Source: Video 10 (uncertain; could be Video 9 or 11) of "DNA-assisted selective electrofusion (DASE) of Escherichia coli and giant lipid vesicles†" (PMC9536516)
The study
The authors turn Escherichia coli HST08 into giant spheroplasts (outer membrane and cell wall stripped, then grown in penicillin G), mix them with synthetic giant lipid vesicles made of DOPC, and test ways of pairing the two before a strong electric pulse.

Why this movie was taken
It shows the Zipper condition. Spheroplasts and vesicles carry complementary cholesterol-anchored DNA Zippers, designed to draw the two kinds of membrane together, and were mixed for 2 hours. No AC field is used; one DC pulse (50 µs, 600 V/mm) is given, in the paper's matching image series at about 0 s. Red: FM4-64, spheroplast cytoplasmic membrane. Blue: SYTO41, spheroplast nucleoid (DNA). Green: TopFluor cholesterol, vesicle membrane. Single-panel spinning-disk confocal view, 100x objective; 19 frames, about 0.34 s apart, clock 0.00 to 6.12 s. Scale bar 5 µm.

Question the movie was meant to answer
What happens to the spheroplasts, the vesicles, their membranes and the stained DNA after the pulse?

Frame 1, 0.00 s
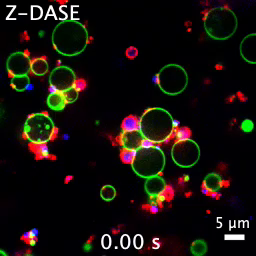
Two kinds of membrane compartment are being brought together: living-derived E. coli spheroplasts, which keep a cytoplasmic membrane (FM4-64) around their nucleoid (SYTO41) but have no wall to bear tension, and DOPC vesicles (TopFluor cholesterol), which are empty lipid shells. The Zippers should hybridise across the gap and hold the bilayers close, but close contact does not by itself merge them. The pulse supplies the missing energy by charging each membrane until it porates. For a vesicle about 9 µm across, I estimate up to 4 V at the poles, and about 2 V for a 4 µm spheroplast, both above the roughly 1 V that typically breaks bilayers. The test is whether paired membranes then fuse and pass DNA across, or simply rupture.

For now the compartments look paired but separate. Spheroplasts and smaller membrane fragments crowd onto vesicles and wedge between them, as in the central cluster, while the larger vesicles stay round and their lumens lack SYTO41. This fits Zipper docking, though nonspecific sticking could look similar. FM4-64 also follows some vesicle rims, which could be dye exchange, adsorbed membrane or earlier fusion. SYTO41 spots with little surrounding membrane probably mark DNA from cells that had already lysed. No pulse damage is evident yet.

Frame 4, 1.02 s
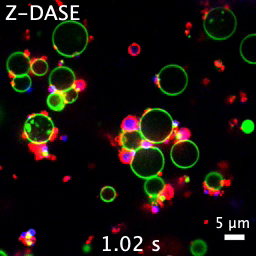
The membranes are holding together by adhesion without merging. In the central cluster, spheroplasts keep their places against the vesicles, and their SYTO41-stained nucleoids stay compact inside them. The flattened contacts persist while the unattached spheroplast nearby drifts about 1 µm, roughly what thermal motion should give a 3 µm body. That strengthens the case for real binding, though it cannot separate Zipper duplexes from nonspecific sticking. Small vesicles trapped inside two larger ones shuffle about while the outer shells stay round, so those lumens are fluid and the shells look intact.

Nothing here shows a pulse response: no vesicle bursts, shrinks or joins a neighbour. Either the pulse has not yet come, or any pores resealed between frames without leaving damage. Beside one small vesicle of the upper-left group, a SYTO41 spot dims and shifts along the rim; the DNA probably moved out of the focal plane, and one frame cannot establish entry into the lumen.

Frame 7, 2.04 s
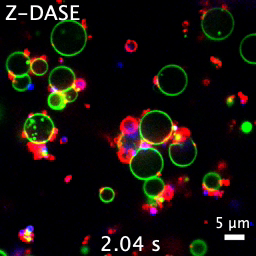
The pulse has almost certainly now struck: between 1.70 and 2.04 s, spheroplast-vesicle contacts that had been stable gave way, so the quiet earlier frames were probably pre-pulse. Beside the central cluster, the vesicle's TopFluor rim opens where a spheroplast was pressed against it. That spheroplast loses its SYTO41 signal as a faint SYTO41 haze appears just inside the opening. In the cluster, the small vesicle between two spheroplasts takes in SYTO41 and most of its TopFluor rim disappears. Both neighbours' nucleoids dim and lurch about 1.6 µm toward it, so whole nucleoids are moving into the space the vesicle held, as well as spilling material.

Probably pores formed in both bilayers at each contact and joined into one opening, letting cytoplasm and loosening chromosome enter the lumen. The FM4-64 outlines still look round here, but they seem to have been recorded slightly earlier than the other two signals, so they do not show that the spheroplast membranes survived. The haze stays near the opening, which suits slow, bulky DNA better than freely diffusing dye. Spheroplast rupture beside a torn vesicle remains possible until the rims reseal as one.

The upper-left spheroplast still holds its SYTO41, and most larger vesicles stay round with dark lumens, even where spheroplasts touch them, so contact alone did not guarantee fusion.

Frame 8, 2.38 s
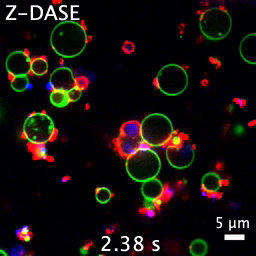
The central cluster is now finishing a merger. The small vesicle that filled with SYTO41 and the spheroplast below it have rounded into what looks like one compartment, bounded mostly by FM4-64 with little TopFluor. Once a neck joins two bilayers, tension probably widens it, while lipids mix and the chromosome loosens into the shared volume. The upper spheroplast still appears as a separate lobe.

Beside that cluster, the vesicle keeps its round outline despite the gap in its TopFluor rim, FM4-64 now tints the rim near the contact, and the SYTO41 haze stays inside. A free hole this large should close or collapse the vesicle within this time, so spheroplast membrane probably spans the gap. That favours fusion over tearing, though mixing looks incomplete.

The spheroplast on the upper-left group took another route, and later than the others: it was still intact at 2.04 s, but its interior now loses SYTO41 as a diffuse cloud appears outside it. Its membrane probably ruptured toward the medium, perhaps as the porated, wall-less cell swelled. Most of the DNA signal goes outside, and the adjoining vesicle's lumen is barely brighter than before.

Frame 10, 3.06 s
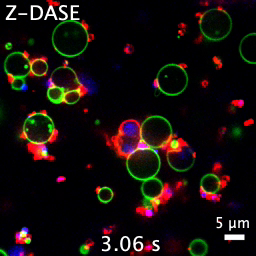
The main action is in the upper-left group, where the lysed spheroplast collapses: its round FM4-64 outline crumples by 2.72 s into a folded patch on the vesicle. With no wall and no turgor, a ruptured membrane cannot hold a sphere. The adjoining vesicle bulges into the vacated space while its rim loses about 40% of its TopFluor and gains FM4-64. It is therefore probably taking in spheroplast membrane, which carries no TopFluor, although FM4-64 can also move as free dye. The released DNA stays outside mostly as a coherent cloud, as expected of a loosened chromosome. A weak SYTO41 haze has nevertheless appeared in the lumen, about three times its earlier level, while the medium equally close to the cloud stays dark. Some DNA or dye has apparently got in, from the lysed spheroplast or from the SYTO41-rich body attached on the vesicle's other side.

The SYTO41 haze in the vesicle beside the central cluster has stayed inside and reaches farther into the lumen, supporting a sealed, fused compartment. In the cluster, the two spheroplast lobes keep separate nucleoids, so merging there has stalled.

A small left-hand vesicle narrows from about 4.4 to 3.4 µm as its larger neighbour widens from 5.9 to 6.3 µm and their contact thickens, which points to membrane passing between them. The unattached spheroplast shrinks and loses its clear ring; delayed pulse damage or focal drift could explain that.

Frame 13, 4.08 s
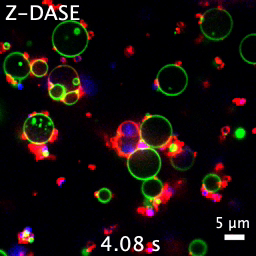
The pulse-damaged compartments are now relaxing along different paths. In the upper-left group, the vesicle beside the lysed spheroplast has grown from about 6.7 to 7.7 µm across, and its rim carries more FM4-64 and less TopFluor. That strengthens the case that spheroplast lipid is joining and diluting the vesicle membrane, though focus may contribute. Most of the DNA cloud still sits outside, while the weak SYTO41 haze in the lumen has strengthened a little, so membrane was transferred far more fully than DNA. A small TopFluor-bright vesicle has also appeared just inside the rim; it may have been released from a neighbour, budded inward, or drifted into view.

The small left-hand vesicle has dwindled to a stub beside its attached SYTO41 spot, while its larger neighbour has kept widening, to about 6.6 µm, with its rim still bright. The neighbour is probably absorbing it through a fused contact, since simple collapse or focal drift would not enlarge the partner.

Beside the central cluster, the vesicle holding SYTO41 narrows from roughly 6.9 to 6.0 µm and its TopFluor rim keeps fading, but its haze stays as bright as before. Vesicles elsewhere keep nearly all their TopFluor, so bleaching is not the cause; lipid loss to the attached membranes, quenching by FM4-64 or a local focus shift could be. Since the haze has not dimmed, free leakage looks unlikely. The two-lobed spheroplast cluster keeps both nucleoids; its merger remains stalled.

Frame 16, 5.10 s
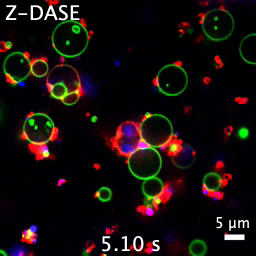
The fused and ruptured compartments are now settling, with no new rupture among the docked ones. In the upper-left group, the vesicle beside the lysed spheroplast widens only slightly more, by about 0.3 µm, and its FM4-64-rich rim persists. The early swelling has slowed, as expected if most of the collapsed membrane's available lipid has already been absorbed. The main DNA cloud stays outside, only a little fainter. The weak SYTO41 haze fills the vesicle up to its rim, and the medium at the same distance from the cloud stays dark, so out-of-focus light from the cloud does not explain it; a little DNA, or stain released with it, is inside.

Beside the central cluster, the vesicle holding SYTO41 stops narrowing, at about 6 µm, and its haze brightens by about a third. Continued leakage is therefore less likely, and a resealed membrane more so, although a focus change could add to the brightening.

The boundary between the two spheroplast lobes looks fainter and their outline smoother, so "stalled" may have been too strong; the membranes may be rounding slowly around still-distinct nucleoids. The unattached spheroplast, shrinking since 3.06 s, has now all but disappeared; one optical plane cannot tell lysis from drifting out of focus. Most other vesicles stay round and without visible DNA, which suggests that delivery remained rare despite docking.

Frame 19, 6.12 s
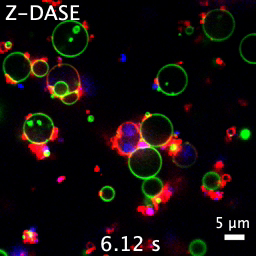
The fused and ruptured compartments have reached a quasi-steady state about 4 s after the apparent pulse. In the upper-left group, the vesicle beside the lysed spheroplast holds at about 8 µm with its FM4-64-rich rim, so its lipid uptake has probably ended. Its lumen haze grows no stronger, while the outside DNA cloud has thinned by roughly a quarter to a third from its peak. Whatever entered is therefore a small share, and the chromosome itself was not visibly delivered here.

Beside the central cluster, the vesicle holding SYTO41 stays near 6 µm, and its DNA signal is now about twice as bright as at 4.08 s and lies nearer mid-lumen, inside a rim that looks closed again. A loosened chromosome drifting inside a closed compartment, perhaps into better focus, would explain this, and it remains the best candidate for fusion with DNA transfer.

The two spheroplast lobes keep separate nucleoids and a visible waist, so the slow rounding I suggested has not progressed. Most docked vesicles stay intact without visible DNA: in this field, adhesion was common, while fusion that delivers DNA was rare.

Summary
Complementary DNA Zippers should hold spheroplast and vesicle membranes together, while the electric pulse opens pores that can join them. Until 1.70 s the attached compartments stayed separate. By 2.04 s several contacts had changed within one frame interval, so the pulse probably struck just before; companion recordings from the same study change at the same clock time.

In the central cluster, the small vesicle between two spheroplasts took in SYTO41 as both nucleoids shifted about 1.6 µm toward it. By 2.38 s an FM4-64-bounded, two-lobed body occupied its place, and it kept about nine-tenths of the cluster's SYTO41 signal. Beside that cluster, a vesicle's TopFluor rim opened and DNA entered; the vesicle shrank by 4.08 s, but its SYTO41 signal never faded and had doubled by 6.12 s. In the upper-left group, a spheroplast that had survived to 2.04 s lost most of its DNA outside by 2.38 s and collapsed. Its neighbouring vesicle then enlarged, gaining FM4-64, losing TopFluor and acquiring a weak SYTO41 haze.

The vanishing left-hand vesicle was probably absorbed by its neighbour, which grew as it shrank. Delivery was rare among all vesicles, but most had only fragments attached; several of the few intact docked spheroplasts responded.

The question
Partly answered. After the pulse, some spheroplasts apparently fused with vesicles and released DNA into them, while another lysed and lost most of its DNA outside; most vesicles kept a closed outline. The 2.04 and 3.06 s frames best show DNA entry, at the central cluster and the vesicle beside it. The 4.08 and 6.12 s frames show retained DNA and altered membranes, including the FM4-64-rich upper-left vesicle. Its lumen haze is weak but real: it rose four- to fivefold while the medium equally close to the outside cloud stayed dark. It may come from the lysed spheroplast or from a SYTO41-rich body attached on the other side. Lipid mixing and DNA delivery can therefore differ greatly in extent. One optical plane cannot prove closed, fused compartments, FM4-64 can move between membranes as free dye, and without a no-Zipper control this movie cannot show that Zippers caused the pairing.

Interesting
1. The left-hand vesicle's growth (about 5.9 to 7.0 µm) adds roughly 43 µm² of membrane, if spherical; its vanished 4.4 µm neighbour had about 60, less their shared contact. This suggests vesicle–vesicle fusion competes with spheroplast fusion. Moderately sure; test with two vesicle populations carrying different lipid dyes and lumen markers.

2. The upper-left vesicle widened from about 6.2 to 8.0 µm, a gain of roughly 80 µm² if spherical, but a smooth 3 µm spheroplast offers only about 30. Its TopFluor also fell to about 36% of its starting level, where that dilution predicts about 60%; vesicles elsewhere kept over 90%, so bleaching is not the reason. Hidden membrane folds, other attached fragments or focus could explain the area; energy transfer to FM4-64 could add to the fading. Low to moderate confidence; test with z-stacks, a protein membrane marker and acceptor bleaching.

3. A bright-rimmed vesicle initially outside that enlarged vesicle lies almost wholly within its outline by 6.12 s. Adhesion may be wrapping slack fused membrane around it, a passive engulfment. Low confidence, since overlap in depth is possible; test with fast volumetric imaging and osmotic control of tension.

